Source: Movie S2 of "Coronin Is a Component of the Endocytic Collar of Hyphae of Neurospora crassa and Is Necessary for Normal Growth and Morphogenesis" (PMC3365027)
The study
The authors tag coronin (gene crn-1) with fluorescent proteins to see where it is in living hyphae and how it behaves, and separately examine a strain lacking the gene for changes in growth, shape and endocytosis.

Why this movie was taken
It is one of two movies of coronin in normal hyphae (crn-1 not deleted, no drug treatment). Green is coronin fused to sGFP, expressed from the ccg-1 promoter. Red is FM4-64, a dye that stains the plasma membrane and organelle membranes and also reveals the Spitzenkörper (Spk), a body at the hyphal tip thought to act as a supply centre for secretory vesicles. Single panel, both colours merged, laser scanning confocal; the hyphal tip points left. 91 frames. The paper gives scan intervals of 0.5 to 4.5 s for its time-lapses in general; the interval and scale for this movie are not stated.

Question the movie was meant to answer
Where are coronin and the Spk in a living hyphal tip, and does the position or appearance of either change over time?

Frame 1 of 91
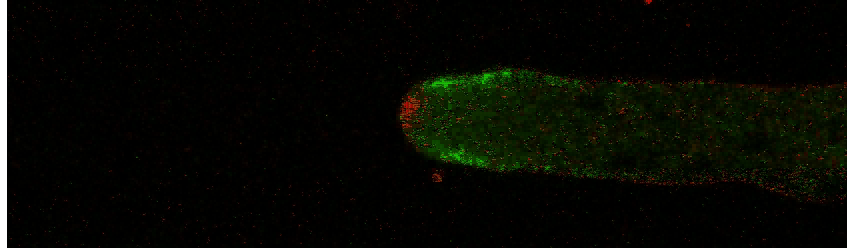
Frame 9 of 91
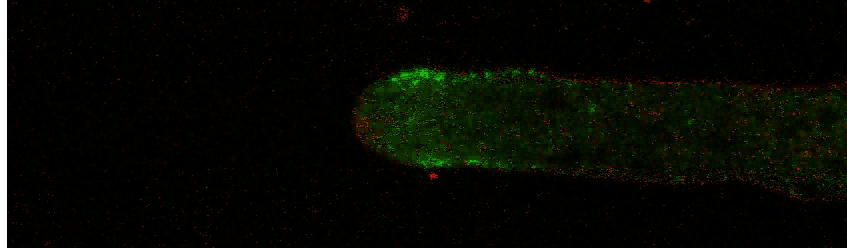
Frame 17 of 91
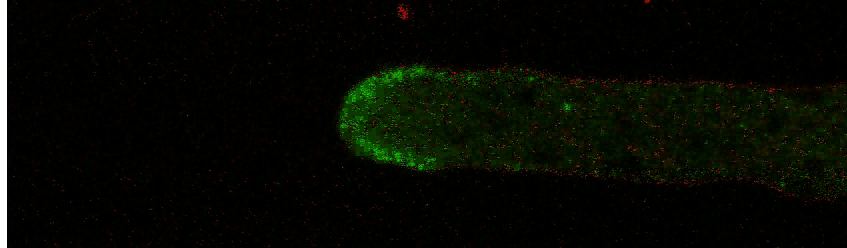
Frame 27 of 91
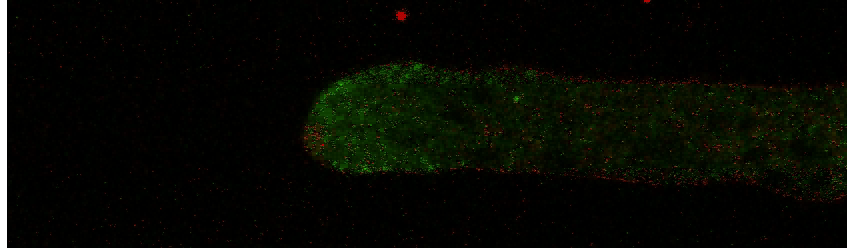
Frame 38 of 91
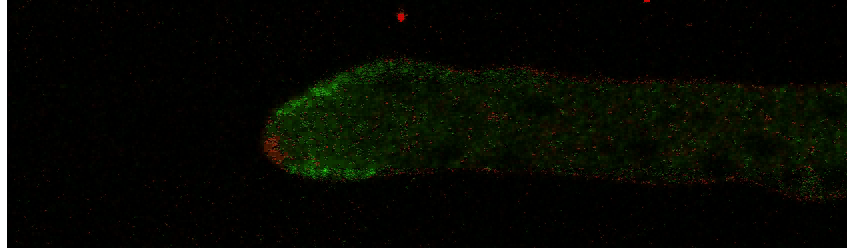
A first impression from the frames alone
Coronin forms a transient apical cap only after the Spitzenkörper has dispersed and growth has slowed. Frames: FM4-64 loosens from a compact body (frames 1-3) to a haze (6-11). Extension drops by about frame 9. Coronin then appears on both shoulders (13) and covers the apex (16-17). Established: actin patches normally sit in a subapical collar, and apical patch caps have been linked to slow growth without a visible Spitzenkörper. Inference: focused secretion normally keeps the patch machinery off the apex, so the cap is a consequence of failing supply rather than the cause of the slowdown. This is a natural, reversible collapse of the two zones in an untreated hypha, but only one episode is seen.

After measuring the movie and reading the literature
Coronin caps the tip when its Spitzenkörper disperses
In one event in one growing fungal thread, the vesicle cluster at the tip faded, growth slowed, and then coronin moved from its usual ring behind the tip to cover it for a few frames, an event the authors themselves report.

A Neurospora hypha normally keeps two membrane territories apart: vesicles fuse at the very tip, fed by the Spitzenkörper, and endocytic actin patches carrying coronin form a collar behind it. The first reader saw these territories merge briefly in Movie S2. The pixels agree, for one event in one hypha. The FM4-64 body fades to half by frame 5, while the tip is still speeding up; extension halves at about frame 8; coronin brightens on the shoulders at 11.6 and over the apex at 14.1. At frames 16-18 apical coronin stands about 10-12 robust SD above the later baseline, and nothing similar recurs.

The cap is a thin cortical rim; shank width and total green barely change. A genuine disturbance near frames 80-85 looks different: the Spitzenkörper stays visible and the green lies behind it. Two specks outside the hypha change brightness during the event, so focus drift is not excluded without z-stacks, but it would not explain the slowing or the lasting bulge.

In the one other movie of coronin in normal hyphae, two measured tips grow steadily and show no cap. In both mutant movies, caps of fimbrin or F-actin appear. These hyphae lack coronin, so the cap belongs to the endocytic patches and does not need coronin. The mutant is unstable, so this is not an independent test in healthy cells.

The order makes it unlikely that the cap caused this slowdown. Whether lost secretion caused the cap is untested; an upstream failure of actin could do both in turn. Several measurements go against the simple story. Growth resumes and the cap clears before FM4-64 visibly returns. Weak apical FM4-64 later in this movie, and in S1, comes without a cap, as do brief slowings. In S3, speed and cap change together with no resolvable order. FM4-64 brightness is a poor stand-in for secretion, or sustained slowing matters more.

The event is not new. The paper's Results and this movie's caption state that coronin patches move to the tip when the Spitzenkörper disassembles, and its mutant text adds slowing. A 2025 paper shows slow tips with fimbrin caps and, in germlings, no visible Spitzenkörper, becoming collars as growth accelerates, and proposes the same displacement model. What remains unreported is the order and uneven recovery in this single hypha.

A weak lead lies elsewhere: shoulder coronin varies with growth pulses of about 7.6 frames, matching 6 of 8 peaks. Tip geometry could produce this. Pulsed growth is known; a pulsing collar would need many hyphae, a known interval and z-stacks.

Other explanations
1) Focus drift/grazing section of an unchanged collar, about 10%. For: specks outside change brightness in frames 5-21. Against: thin rim with a darker interior, near-constant shank width, steady total green, slowing and a lasting bulge at x about 370-450, and a different look in the real disturbance at 80-85. Not excluded without z-stacks.
2) Common upstream failure (actin cables/Spk core, calcium) disperses the Spk and frees patches, about 35% as the cause within a real event. For: cytochalasin or benomyl moves coronin to the dome (Fig 3); the mutant's Lifeact core is lost with the Spk. Against: about 7 frames separate Spk and shoulder changes. Untested here.
3) Growth rate alone sets collar distance. For: speed recovers before the cap clears and before the Spk; S1 grows steadily with weak apical FM4-64 and no cap. Against: brief equally slow troughs have no cap; shoulder green nearly doubles within 2-3 frames, which suggests assembly or movement.
4) Phototoxicity or dye/handling stress as trigger: plausible, untested (event starts at about frame 3).

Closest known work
PMC3365027 (opened): same movie, same event; lacks timing.
PMC12387980, From Cap to Collar 2025 (opened, passages; nearest other): N. crassa fimbrin forms an apical cap without visible Spk at low elongation rate and becomes a collar as speed rises and the Spk appears; proposes that exocytosis displaces endocytosis and says causality is not established. Same states and inference; differs in direction (cap to collar in germlings, branches, injury repair), marker, and not a transient reversal in a growing hypha.
PMC7889276, review (opened, passages): collar dissipates with cessation of growth.
PMC12704382 (opened, passages): Spk versus crescent linked to elongation rate in Botrytis; cites Takeshita 2017 (17 +/- 6 s apical pulses in N. crassa) and Lopez-Franco 1994 pulsed growth; not endocytic patches.
PMC4985162 (abstract opening only): yeast Sec4 couples exocytosis to endocytic actin.
LEFT AS NEW: only the measured order and the asymmetric recovery in one normal hypha.

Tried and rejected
Drift, repeated frames, global brightness change and section change as explanations; section change is made unlikely, not excluded. A second cap in this movie: none; frame 85 is a band behind the tip during a disturbance. S1 tracking is invalid before frames 6-7, and for the upper-left hypha from 17 (tip at region edge); those rows were not used, and the claim that S1 hyphae keep a bright Spk was dropped because the measurement did not show it. Trace of the lower red speck failed (window misplaced), so its fading is by eye. No seconds or micrometres given.

